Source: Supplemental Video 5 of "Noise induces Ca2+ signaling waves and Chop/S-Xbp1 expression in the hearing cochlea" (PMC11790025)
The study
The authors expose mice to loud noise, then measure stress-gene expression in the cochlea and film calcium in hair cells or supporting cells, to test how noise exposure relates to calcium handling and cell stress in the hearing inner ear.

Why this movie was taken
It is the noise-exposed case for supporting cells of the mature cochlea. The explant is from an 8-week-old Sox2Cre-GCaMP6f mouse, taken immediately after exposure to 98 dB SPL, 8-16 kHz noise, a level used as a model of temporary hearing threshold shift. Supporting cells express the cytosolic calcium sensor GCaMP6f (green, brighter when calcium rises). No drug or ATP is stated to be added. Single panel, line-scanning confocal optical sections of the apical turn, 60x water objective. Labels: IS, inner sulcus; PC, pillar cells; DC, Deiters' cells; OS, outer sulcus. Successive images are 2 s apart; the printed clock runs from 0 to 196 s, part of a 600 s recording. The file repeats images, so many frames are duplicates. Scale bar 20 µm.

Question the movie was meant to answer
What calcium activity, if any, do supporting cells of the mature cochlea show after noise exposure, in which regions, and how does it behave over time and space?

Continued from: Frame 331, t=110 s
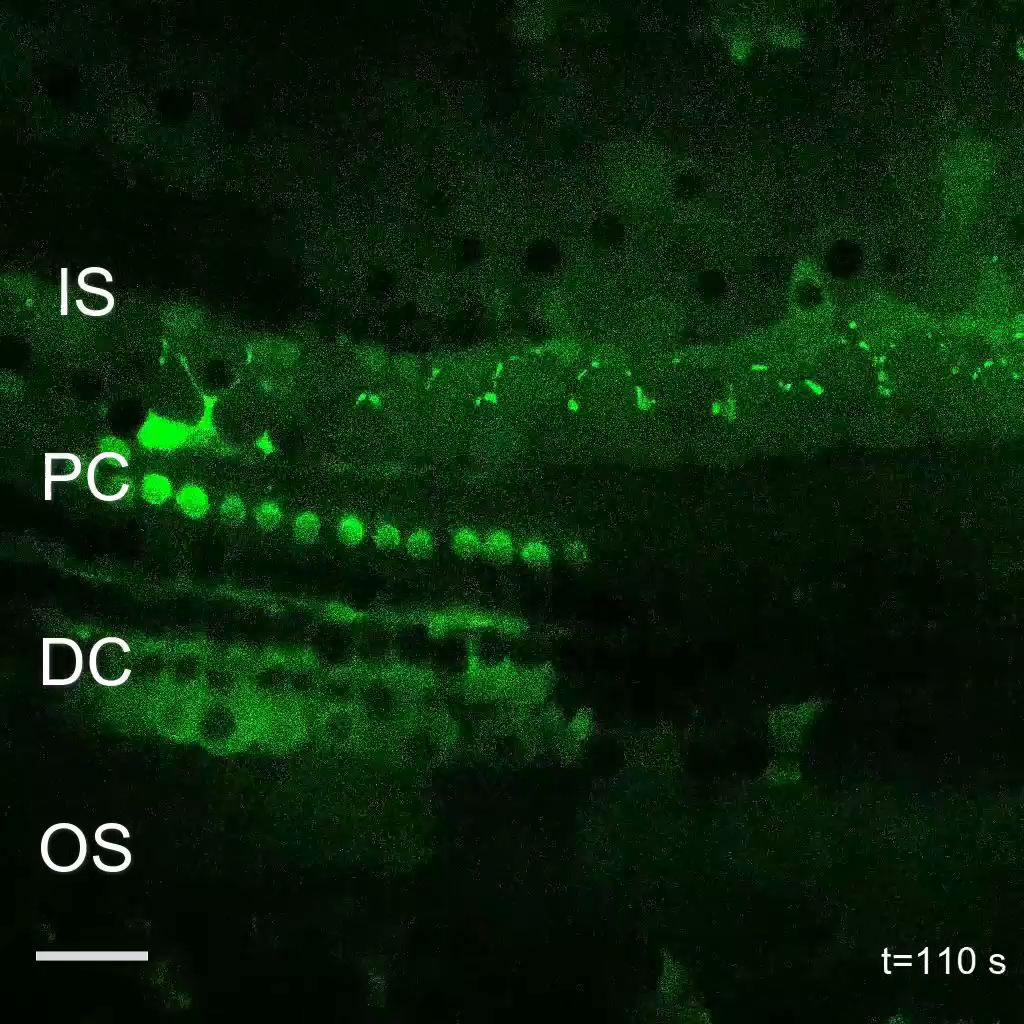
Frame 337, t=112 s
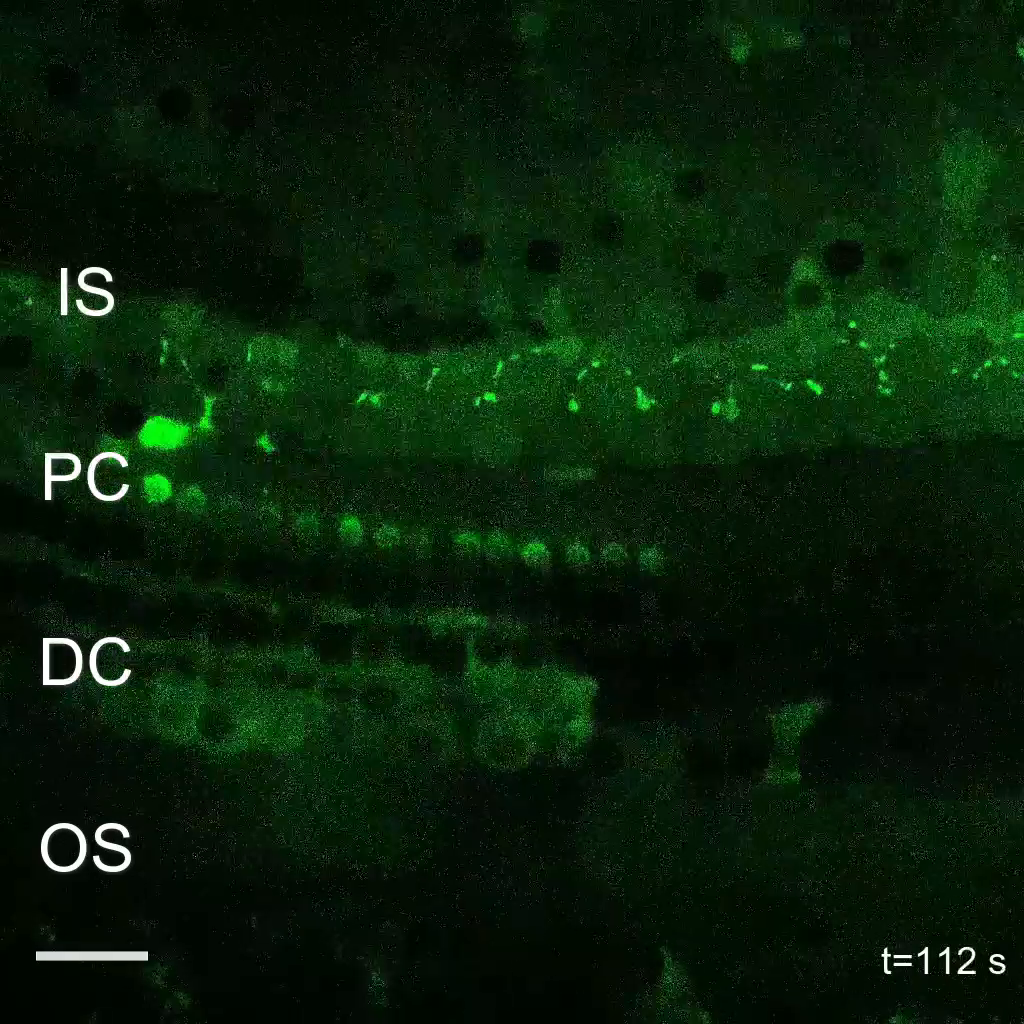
The calcium wave is now a travelling band: pillar and Deiters' cells at its front are still being recruited while most cells behind it rapidly clear their calcium. Two more profiles join the longer pillar row, moving its front about 13 µm (6-7 µm/s), so my reading of steady slowing was premature; counting a few discrete cells every 2 s makes speed uneven. The newest profiles are still dim, which could mean weaker responses or early rises. A short bar also lights in the inner pillar region nearly level with this front, and the Deiters' edge gains roughly 7 µm.

Behind it, several pillar profiles nearly vanish within 2 s, whereas the first pillar cell and the bright cell on its inner side stay high. Clearance therefore differs between cells, perhaps because some have prolonged release or entry. The branched cell's fine branches fade before its stem, again fitting faster recovery in thin processes. The beaded threads persist, arguing against defocus.

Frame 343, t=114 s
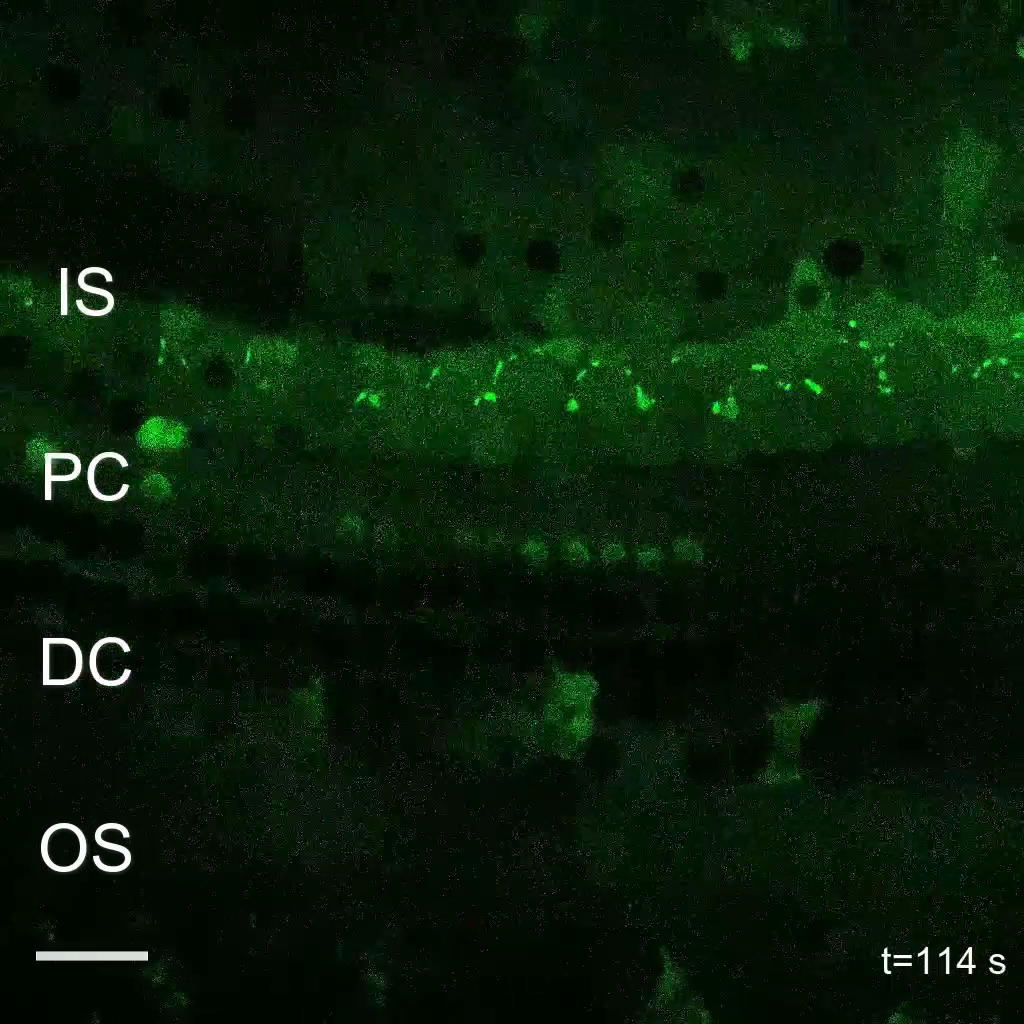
The Deiters' cells now clear calcium almost together, while the pillar-cell wave still creeps forward. In 2 s nearly the whole lit Deiters' sheet, along with its processes between the outer hair cells, falls close to baseline. Only the most recently reached cells at the far edge and one faint patch nearer the start stay lit. That edge does not advance, so spread there has stalled, perhaps because the messenger is now too dilute. Cells recruited seconds apart drop nearly together, so shared loss of the messenger may contribute besides each cell's own pumps; compression could sharpen the drop.

In the longer pillar row one more profile joins, about 7 µm ahead (3-4 µm/s), and only the last five or so stay clearly bright. The first pillar cell and its bright inner neighbour finally dim, so their prolonged signal is ending too. The branched cell's stem and the short bar have vanished, confirming both as transients. In the opposite direction, a cell near the inner pillar edge newly brightens, so recruitment may continue there.

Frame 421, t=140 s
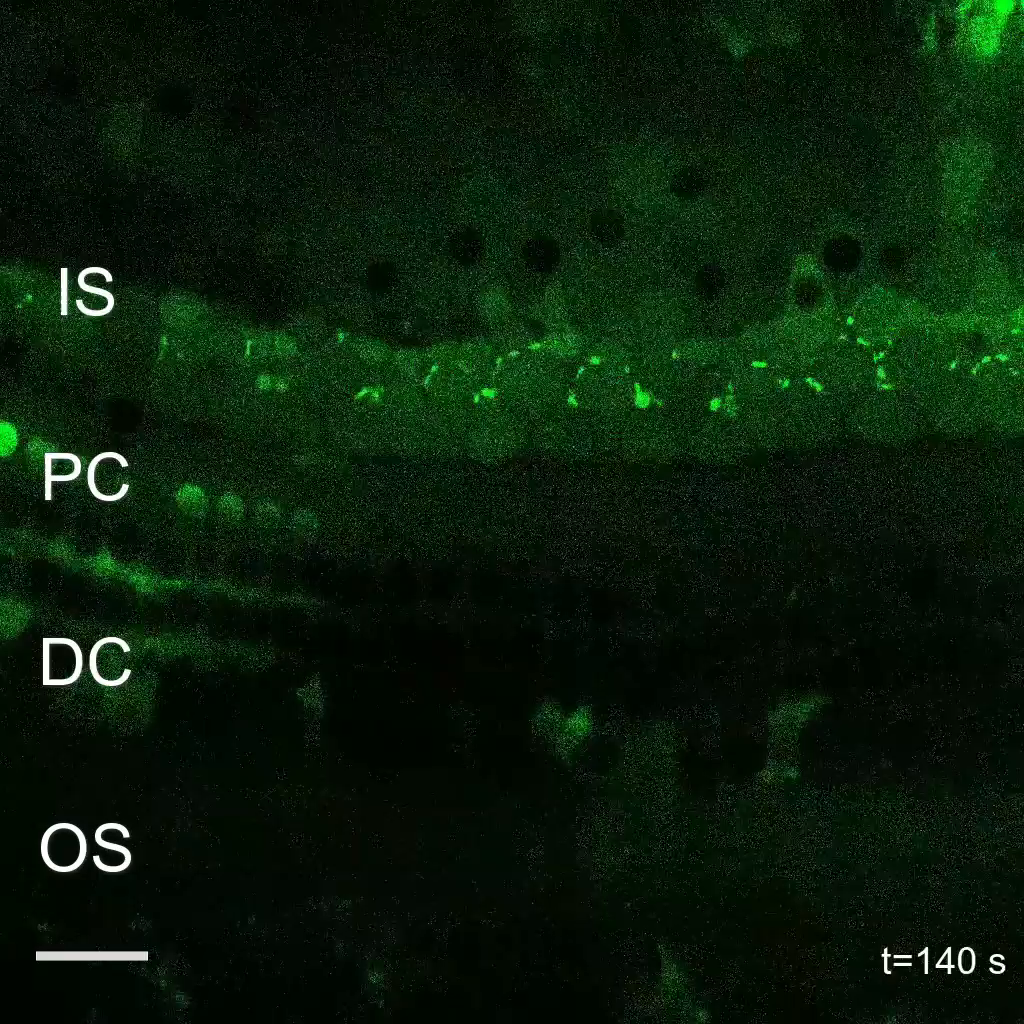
The supporting cells finish one calcium wave, rest, then begin another in the same pillar and Deiters' region. By 118 s only the most distal pillar profile of the old wave is still lit, and the cell I thought might extend recruitment the other way has cleared. Two isolated flashes follow much farther along the organ, a faint one in the pillar region at 122 s and a bright compact one near its inner edge at 130 s. With no lit path to them, they may be separate single-cell events.

At 134 s the region is quiet. By 136 s Deiters' processes between the outer hair cells and two outer pillar profiles are bright, strongest about 15-45 µm inside the field, while the tissue at the field edge is still nearly dark. By 138 s the signal has reached that edge and nearly aligned fronts about 55 µm in; it gets no farther and is fading by 140 s. The wave therefore probably starts within view, or just outside this optical section, and spreads both ways. Some of this tissue also lit at 106-108 s, so it can respond again within about 30 s, presumably with calcium stores at least partly refilled.

An intense inner sulcus rise at 140 s, roughly 150 µm away, is probably independent and shows that this region can respond too.

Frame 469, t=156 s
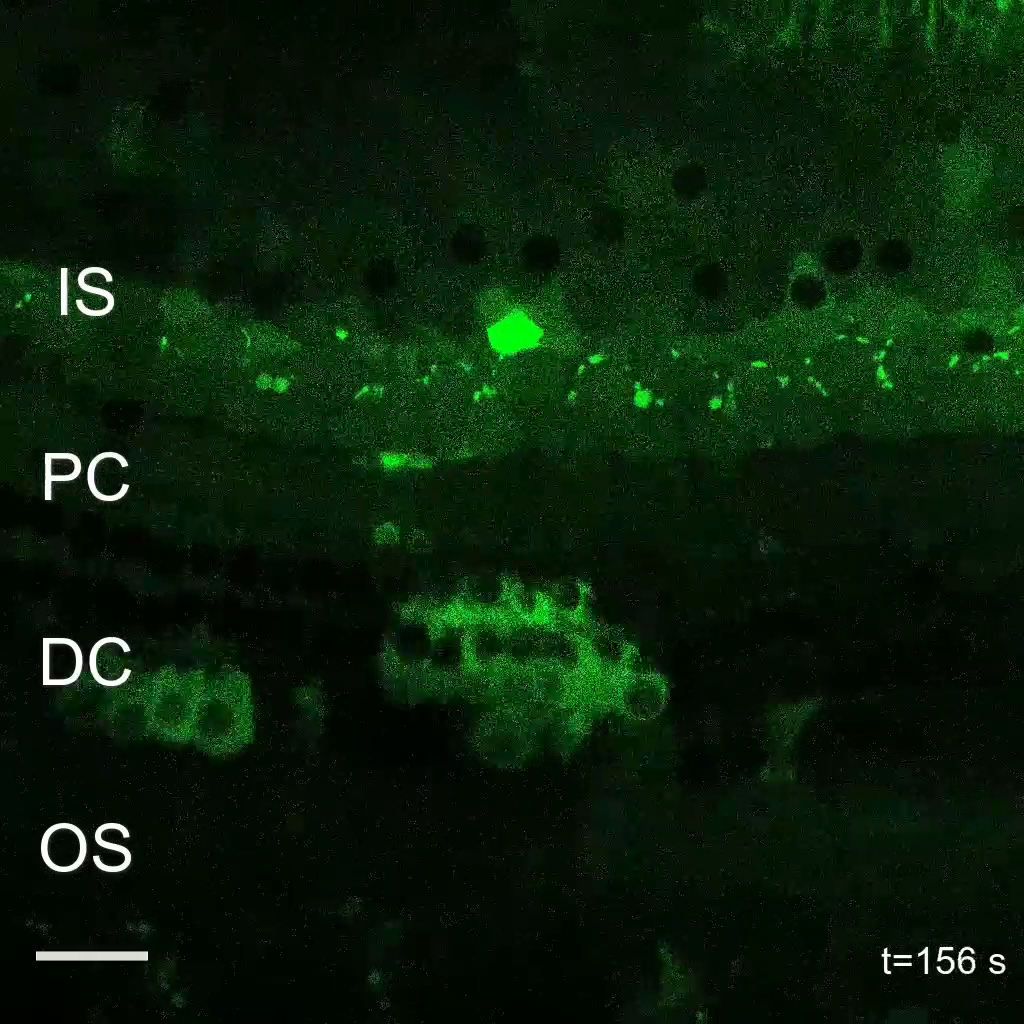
The supporting cells clear one wave, then start new calcium rises in several regions. The pillar and Deiters' signal has almost gone by 142 s and is quiet by 144 s. The inner sulcus rise, however, grows into a wave of its own, its lit area lengthening by roughly 40 µm between 140 and 148 s (about 5 µm/s) before dimming by 156 s. Inner sulcus cells, or finger-shaped cells at its inner margin, can therefore propagate signals as well as flash.

At 150 s a bar at the inner pillar edge and two profiles in the outer pillar row light up. The bar lengthens by 152 s, then shrinks, and the two profiles do not yet recruit others along their row. At 154 s an outer Deiters' cluster lights about 50 µm away, and only at 156 s is a Deiters' sheet about 50 µm long bright beside the pillar profiles, sparing dark discs that are probably outer hair cells or nuclei. The pillar signal may have triggered the adjoining sheet, but the cluster came first and lies beyond an unlit gap, which suggests released ATP, out-of-plane spread or separate starts. One intense cell near the inner sulcus edge also lights at 154 s without clear recruitment of its neighbours, so a strong rise does not immediately spread.

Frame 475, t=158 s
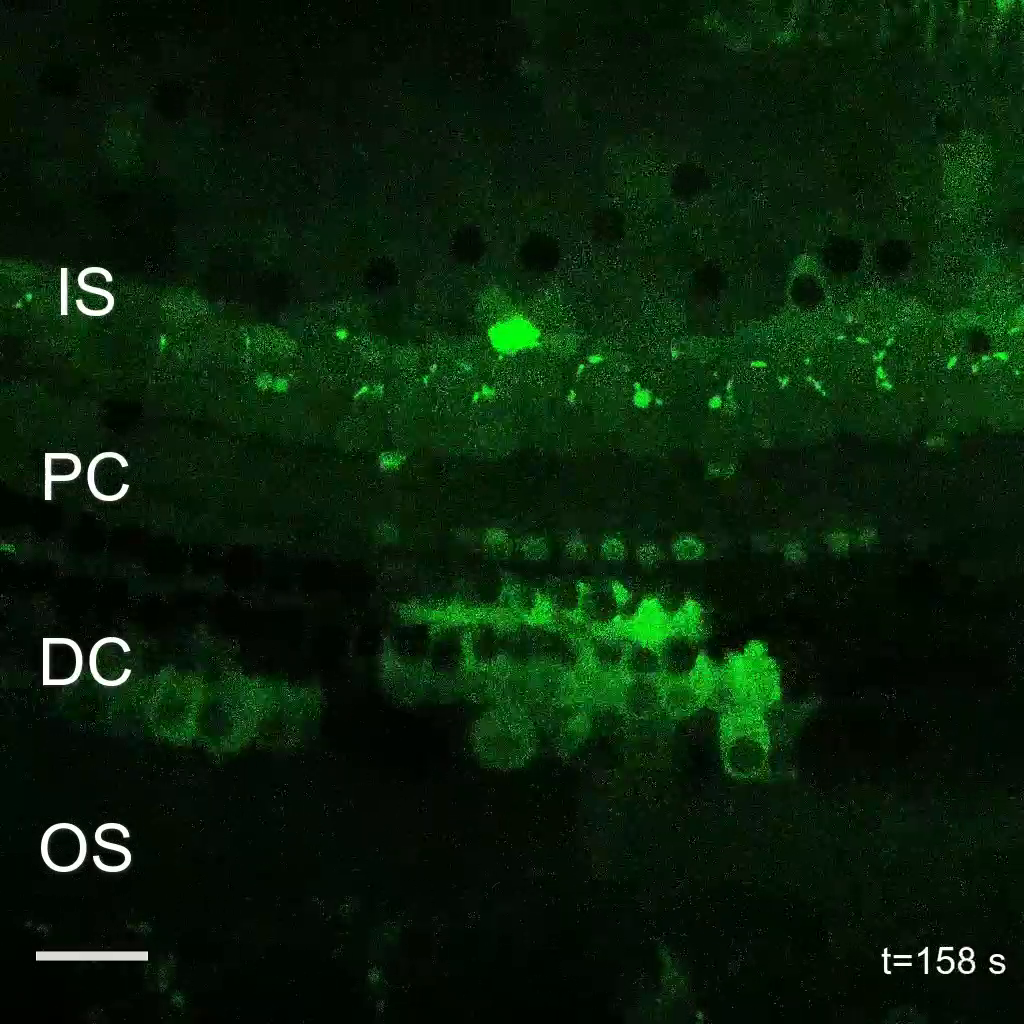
The calcium wave now travels along the organ as a moving front in the Deiters' cells and draws in the outer row of pillar cells. In 2 s the Deiters' front advances about 20 µm (roughly 10 µm/s). The newest cells are among the brightest, yet most of those behind stay about as bright as 2 s before; only the earliest part of the sheet starts to dim. One new cell is lit around a dark disc, probably its nucleus.

About six outer pillar profiles appear, mostly beside Deiters' cells that were already lit, so signal may pass radially from Deiters' to pillar cells. Fainter profiles extend nearly 20 µm beyond the Deiters' front. Reaching them along the pillar row alone would need about 40 µm/s, so extracellular ATP or several entry points are plausible, though untested.

The separate outer cluster dims but spreads about 12 µm toward the main wave, without joining it. The intense inner sulcus cell stays high and still recruits no clear neighbour.

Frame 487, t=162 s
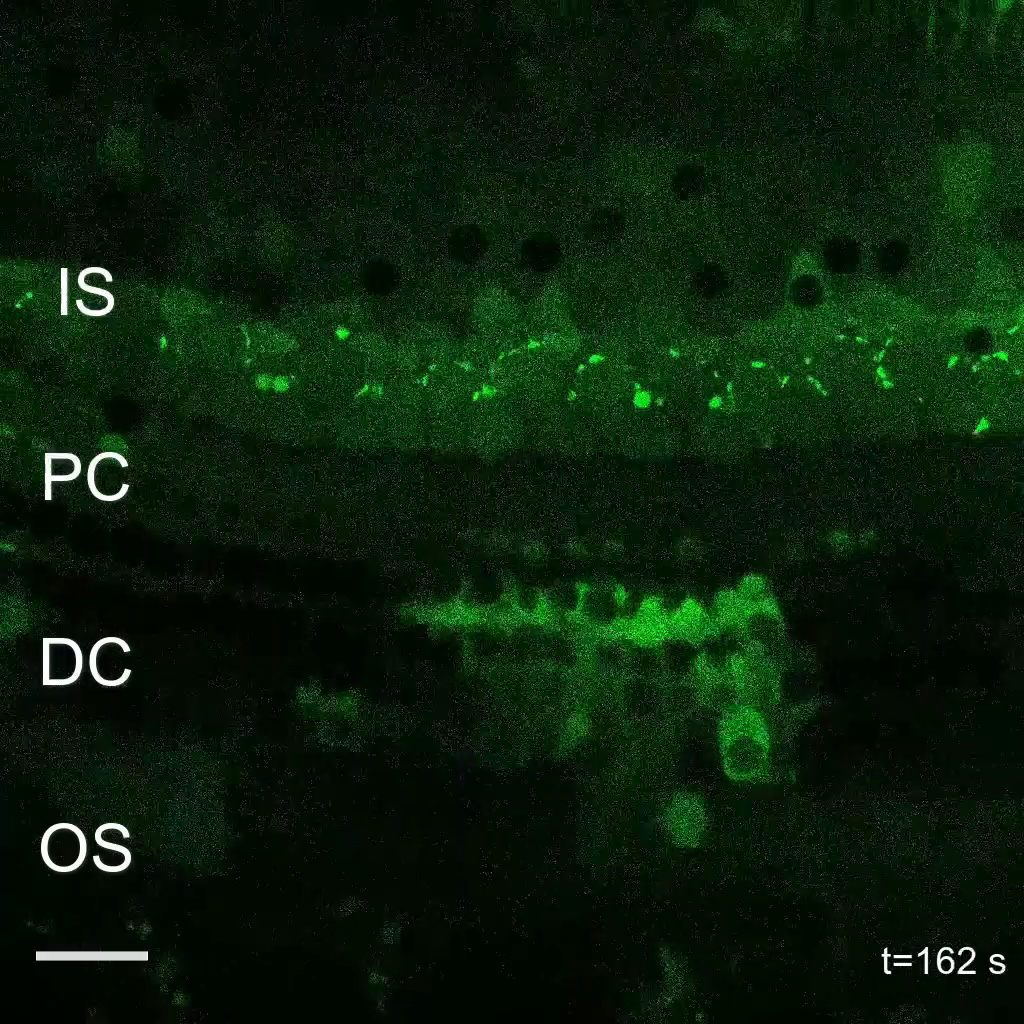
The Deiters' wave advances, pauses and begins to clear behind its front, row by row. By 160 s the row nearest the pillar cells has recruited about 14 µm more tissue (7 µm/s), drawing level with the outer Deiters' front. That shared edge then nearly holds at 162 s, perhaps because the messenger is near threshold there or because the next cells respond after a delay. The outer rows clear first, while this later-recruited row and one cell around its dark nucleus stay high. The pillar row is almost dark, its farthest profiles fading last.

The separate outer cluster behaves as its own wave and now meets the main one: by 160 s its older cells clear while dim outer cells light right across the former gap, and the main sheet also spreads a little back toward it. Nothing continues past the meeting, and only one small patch remains there at 162 s. Outer sulcus tissue beside the cluster glows faintly by 160 s, and by 162 s a discrete outer sulcus cell lights close to the main wave. Radial spread by IP3 or ATP is plausible.

The intense inner sulcus cell, lit since 154 s, loses most of its signal within 2 s, so it was a brief, essentially single-cell transient.

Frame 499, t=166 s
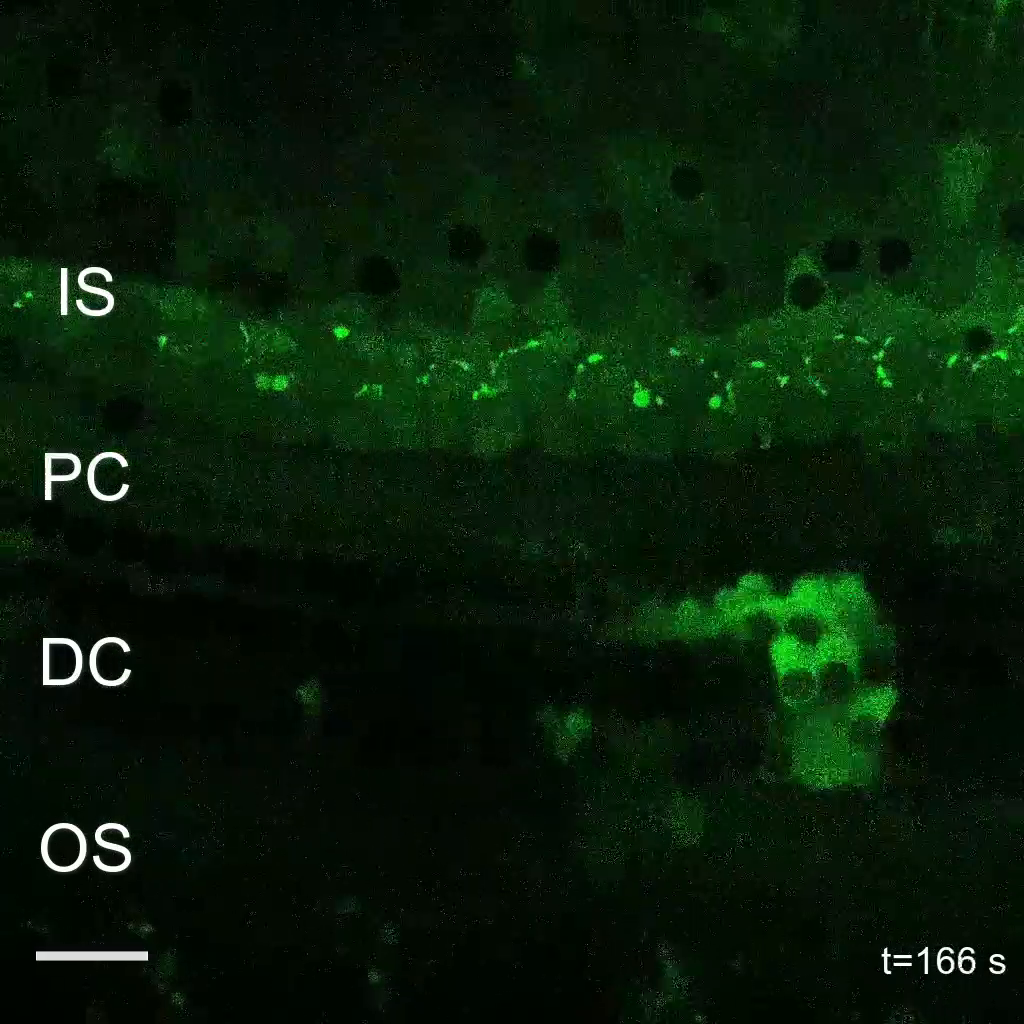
The Deiters' wave renews its advance after the pause. By 164 s a few dim cells appear about 6 µm beyond the held edge, and by 166 s Deiters' cells across several rows are bright, carrying the front another 13-14 µm (about 7 µm/s). In the adult mouse cochlea, waves started by local damage among the outer hair cells average about 7 µm/s and travel less far when ATP receptors are blocked (PMC6312409), so ATP is a likely messenger, though untested here. These late recruits are about as bright as earlier ones, which a messenger simply diluting from one source would not predict. Each cell probably renews the signal after a variable delay, by releasing more ATP or making more IP3. Dark discs among them, probably outer hair cells or nuclei, remain unlit.

Behind the front, the older Deiters' cells are almost dark, including the one around its nucleus. The pillar profiles that lit earlier also go dark, but by 166 s faint outer pillar profiles glow roughly 10-20 µm ahead of the Deiters' front. The two rows therefore keep different timing. The outer sulcus cell holds at 164 s and then fades without clear onward spread.

